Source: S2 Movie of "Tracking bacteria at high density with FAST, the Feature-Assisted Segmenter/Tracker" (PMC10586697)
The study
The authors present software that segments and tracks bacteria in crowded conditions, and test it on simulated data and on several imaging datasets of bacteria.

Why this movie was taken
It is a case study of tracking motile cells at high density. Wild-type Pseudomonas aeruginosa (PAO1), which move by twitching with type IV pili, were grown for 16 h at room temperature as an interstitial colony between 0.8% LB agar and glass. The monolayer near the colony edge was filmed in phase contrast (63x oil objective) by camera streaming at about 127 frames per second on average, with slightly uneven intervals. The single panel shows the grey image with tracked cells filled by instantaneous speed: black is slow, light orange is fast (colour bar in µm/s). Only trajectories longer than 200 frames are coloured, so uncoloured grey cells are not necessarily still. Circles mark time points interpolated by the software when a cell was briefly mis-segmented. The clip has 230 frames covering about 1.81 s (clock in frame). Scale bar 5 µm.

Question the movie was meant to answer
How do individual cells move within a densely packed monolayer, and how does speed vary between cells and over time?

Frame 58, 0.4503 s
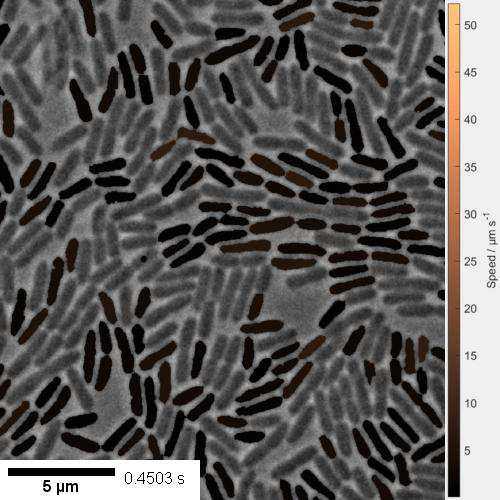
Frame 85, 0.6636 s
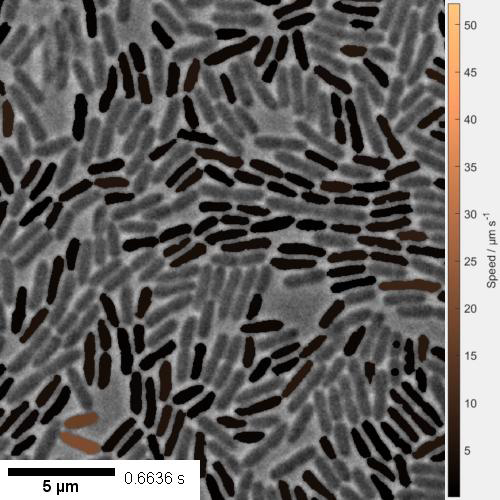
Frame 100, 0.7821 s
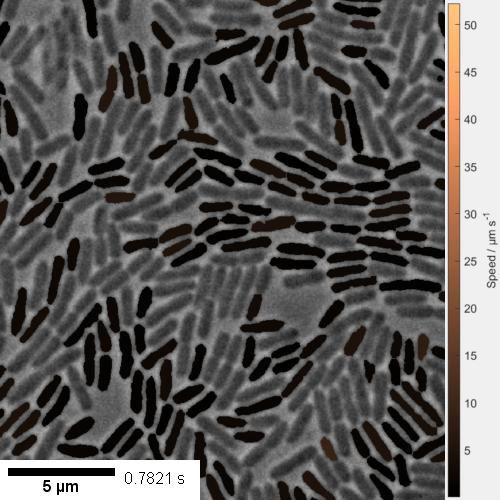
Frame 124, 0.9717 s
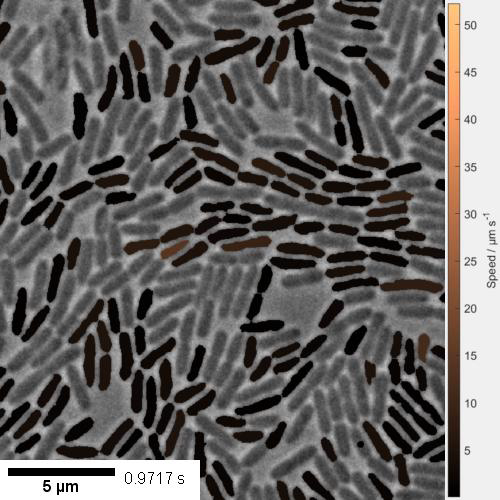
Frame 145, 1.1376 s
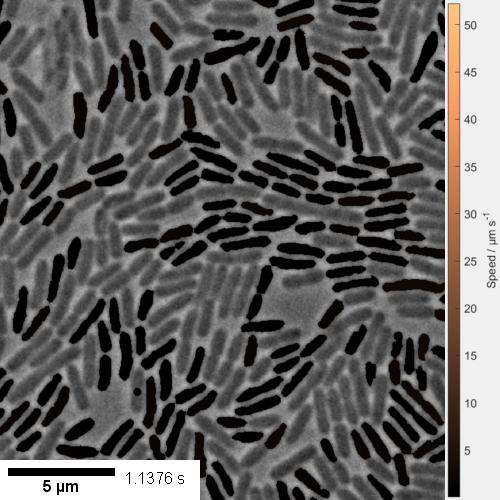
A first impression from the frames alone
Two rods snap as one unit, pivoting on their pocket-facing poles. Both rods read about 20 µm/s at frames 85 and 86. By frame 92 both have turned in the same sense and they hold the new angles. Their pocket-facing poles stay nearly fixed while their far, crowded poles swing about 0.5 µm. A single released pilus should fling one cell, so joint rotation needs mechanical coupling: a pilus from one rod bound to the other, adhesive matrix, or a hidden neighbour pushing both. The pivot is also unexpected, because the pole facing free space acts as the anchor and the crowded pole is the mobile one. Pili are invisible, so the coupling is inferred.

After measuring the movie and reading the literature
Two touching bacteria jerk and rotate together
In a packed film of bacteria, two rods lying almost against each other rotated the same way within about two video frames, which is most simply read as one rod's sudden jerk pushing the other aside, though the cause was not tested.

Tests that cannot be run come first: pili are not visible, there is no pilus mutant, and which rod moved first is not resolved at 8 ms per frame. The cause is therefore untested. The motion itself is clear.

Two Pseudomonas rods at the edge of a small cell-free pocket snap together. Between frames 85 and 87, about 16 ms, the upper rod turns by 19° and the lower by about 14° in the same sense, and both keep their new angles for roughly 0.85 s. Their left poles sweep 0.44-0.46 µm while their right poles move 0.06-0.14 µm. The steps are about four times the 99th percentile in the movie, and background patches stay still.

The first reader argued that joint rotation needs a pilus between the cells, matrix, or a hidden pusher. That leaves out plain contact. The rods are separated by 5 px before and after, close to the usual nearest-neighbour spacing (median 4.1 px). The upper rod's final outline overlaps the lower rod's old position, so it could only finish its turn if the lower rod moved. The lower rod's right pole is jammed against another cell, not free, and its left pole swings into a gap, so the 'unexpected pivot' holds at most for the upper rod. Both left poles crept the opposite way for 84 frames beforehand, compatible with the slow loading and fast release modelled for isolated cells.

Some measurements go against contact as a general rule. Of 26 distinct jolt events, 18 moved no tracked neighbour, and 44 of 52 touching neighbours stayed below the jolt threshold. Eight of 26 had a jolting neighbour against 3.1 expected by time shuffling (P=0.007), but only 6 of 24 outside the frames around this event, with small steps in mixed directions. Only two events, this one and a slower one at frames 84-92, show neighbours moving together in the same direction. My first count, 13 of 35, was inflated by counting partners twice. A second same-sense turn near frames 195-215 and the joint creep beforehand also fit a tether, and two rods 4-6 µm away started turning slightly earlier, so a tether or wider relaxation remains open.

The source paper shows single-cell slingshots and mentions possible neighbour effects, with no joint events in the text read or in Fig 5. Simulations already show resting twitchers moved by neighbours through contact alone. What is left is one well-measured joint snap, an example of an expected mechanism. The full 750-frame dataset could show whether it recurs.

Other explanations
(a) Pilus of one rod bound to the other, or adhesive matrix, L leading and dragging U: about 20%. For: constant gap after the snap, a second same-sense turn near frames 195-215 (r=0.46 for frames 190 on), left poles creeping together beforehand (r=0.83), and that most touching neighbours are not carried. Against: angle increments outside the event are weakly correlated overall (r=0.17) and negative in frames 1-80 (-0.42), so no rigid bond; contact explains the rest.

(b) A neighbour or the surrounding patch moving first: about 10%. Against: the grey rod at the left poles starts at frame 86 and shifts mostly at 87-88. For: two rods 4-6 µm away began a slower turn at about frame 83-84, and untracked cells other than two grey neighbours were not measured.

(c) Hydrodynamic drag in the thin film: about 5%; not separable from contact.

(d) Two independent releases in the same two frames: about 4%; jolts this large are rare and simultaneity is within one frame.

(e) Artefact (drift, identity swap, splice): under 1%.

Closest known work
Nearest: PMC10586697 (opened), same movie and class of burst. Left as new: the description of one two-cell, same-sense snap with contact geometry, and the count of partners per jolt.
PMC7330051 (opened): simulated pili-based twitchers at high coverage; resting cells are moved by retracting neighbours through steric contact alone, with large-step tails. Same mechanism in principle; simulation, no millisecond snap of a pair.
PMC5385500 (opened): model of slingshots in isolated P. aeruginosa; release of one of two opposed tense pili gives a fast jump with rotation. No neighbours.
PMC4263163 (opened): single-cell slingshots on soft polymer brushes; no joint events in the passages read.
PMC11868832 (opened): P. aeruginosa cell-cell collisions with touch-turn responses; different time scale.
Jin 2011 and Gibiansky 2013 were not readable (ids recalled, not verified); leads only.

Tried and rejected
- My first count, 13 of 35 jolts with a jolting neighbour (null mean 2.7), counted each cell of a joint event separately and included crop edges. Merged and edge-excluded it becomes 8 of 26 (null 3.1, 95% 1-6, P=0.007); without frames 83-93 it is 6 of 24, with no separate null run for that subset. The claim that joint jolts are common is withdrawn.
- In the 6 other events with partners, partner steps were mostly small (3.3-4.9 px) and directions mixed (cosine -0.81 to 0.48), unlike this pair (0.97). They do not support co-directed coupling and may include segmentation error; I did not check each by eye.
- Camera or stage jump: background still.
- Grey neighbour first: not before frame 86; row-by-row ridge centres are noisy.
- Identity swap: outlines continuous.
- U leading L: threshold-dependent, not claimed.
- Rigid bond outside the event: not supported.
- Gaps of 1-3 px at frames 85-86 came from a low colour threshold; at 40 the gap is 5 px.

